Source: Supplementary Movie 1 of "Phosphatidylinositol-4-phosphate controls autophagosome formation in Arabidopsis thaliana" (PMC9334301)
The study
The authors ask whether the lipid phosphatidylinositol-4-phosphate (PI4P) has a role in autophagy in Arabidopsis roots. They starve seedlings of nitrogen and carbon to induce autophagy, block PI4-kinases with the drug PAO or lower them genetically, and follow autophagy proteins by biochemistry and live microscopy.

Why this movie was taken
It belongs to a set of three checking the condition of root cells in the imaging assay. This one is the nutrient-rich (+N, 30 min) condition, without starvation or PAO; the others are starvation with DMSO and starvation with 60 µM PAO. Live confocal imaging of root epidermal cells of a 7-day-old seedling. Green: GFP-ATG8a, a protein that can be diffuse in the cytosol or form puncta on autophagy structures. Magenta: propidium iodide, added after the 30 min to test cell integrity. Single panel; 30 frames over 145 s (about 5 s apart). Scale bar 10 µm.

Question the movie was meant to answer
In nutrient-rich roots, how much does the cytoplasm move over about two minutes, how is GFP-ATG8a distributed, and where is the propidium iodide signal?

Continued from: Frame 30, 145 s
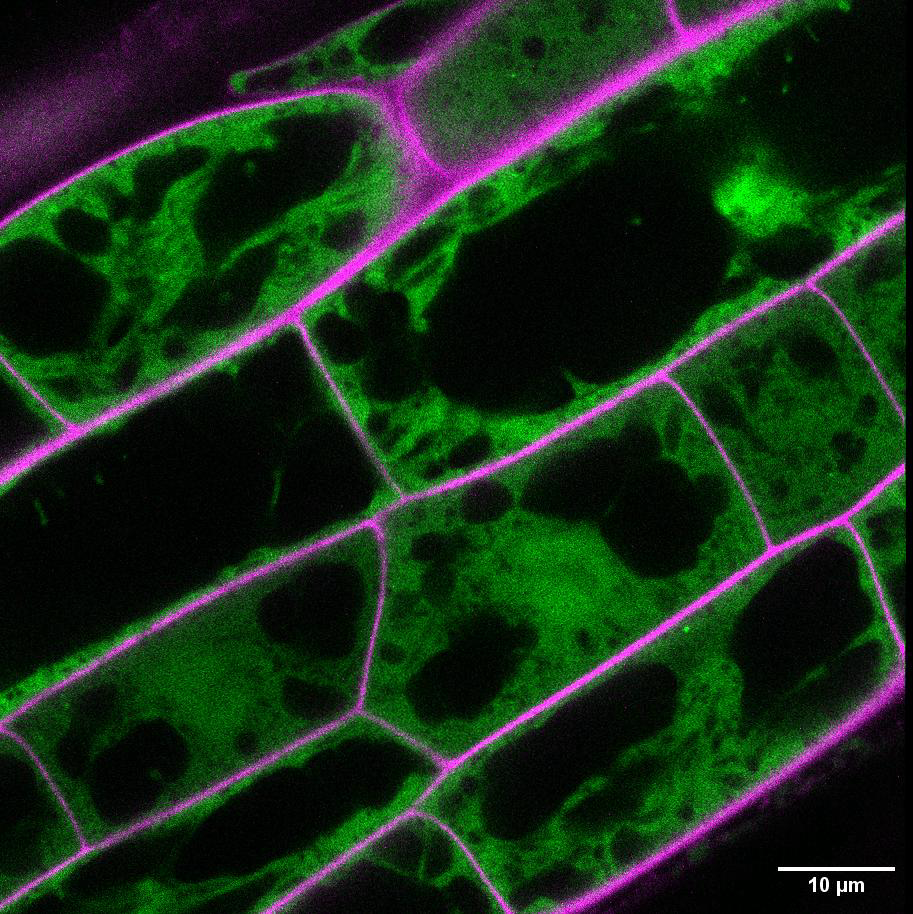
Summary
These nutrient-fed epidermal cells kept their membranes intact and showed only slow, local movement of cytoplasmic strands, without bulk streaming. Vacuoles confine the cytoplasm to a cortex, strands and a perinuclear pocket. In the accepted model, actomyosin forms and moves such strands [PMC4411111], and flexible tonoplasts probably yield. The fastest changes were in the lower vacuolated cell, where a mesh rearranged throughout and a strand present from the start looked segmented by 115-120 s and nearly continuous by 135-145 s. In the vacuolated cell beneath the dense cell left of the central one, a looped strand shrank to a stub by 60 s, faint strands crossed the gap at 65-90 s, and they were gone by 100 s. At the end of the largest vacuole, a strand parted at about 40-50 s and the gap widened steadily to over 3 µm. Denser cells changed less.

GFP-ATG8a stayed mainly diffuse and propidium iodide outlined walls. Much of the change ran in one direction in all cells: the bright perinuclear patch shrank from about 25 to 9 µm², the central nucleus lost its darker contrast, and walls shifted by up to about 0.8 µm in different directions. Slow creep in focus therefore probably explains much of the gradual change, including the widening gap, but does not readily explain the quicker rearrangements in the lower cell's mesh.

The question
The movie answers the localization parts clearly and the movement part partly. GFP-ATG8a is mainly diffuse in cytosol and strands, absent from most of the vacuolar lumen, with few bright puncta and no evident rise: about 5-8 in the field at any time, against about 30 in the starved DMSO companion counted the same way and 2-3 in the PAO one. Propidium iodide stays on walls, with haze where a wall is probably cut obliquely. Its wall signal rises by roughly a third, through continued dye loading or the focal change, while the vacuoles and nuclei checked stay near background.

Cytoplasm moves little over 145 s. Images 20 s apart stay very alike in most cells and differ most in the lower cell's mesh. They differ more in the starved DMSO companion, whereas the PAO companion hardly changes. Movement was not measured as speed, each condition here is one root with cells of different vacuolation, and one optical plane mixes true motion with passage through focus.

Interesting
First, a GFP-ATG8a punctum appears in the lower cell's cortex within one 5 s step at 50 s and stays beside the wall to 145 s while nearby strands move. The sudden start suggests it travelled there and stopped. It may be an autophagosome tethered to the cortex or endoplasmic reticulum, or an aggregate. Its persistence is clear; its identity is not. Autophagy mutants, lipidation-deficient GFP-ATG8a and cortical markers would test this.

Second, small spots, fingers and rings appear within vacuolar profiles, including a ring in the upper-left cell and dots in the upper-right vacuole. Those dots stay within about half a micrometre for the whole movie, whereas bodies free in the vacuolar sap would be expected to diffuse, so strand tips or cortical puncta seem likelier than free autophagic bodies. Soluble GFP alone can mark the tips of strands as puncta inside the vacuole, which may be cross-sections of membrane sheets [PMC4411111]. Confidence is moderate. Z-stacks with a tonoplast marker, plus concanamycin A, would help separate these.

Third, neighbouring cells differ in vacuolation and motility. This may reflect hair versus non-hair fate or maturation; the difference is clear, its cause uncertain. Cell-fate reporters, actin imaging and motion tracking matched for vacuole area, with focus held by a z-stack, would test this.

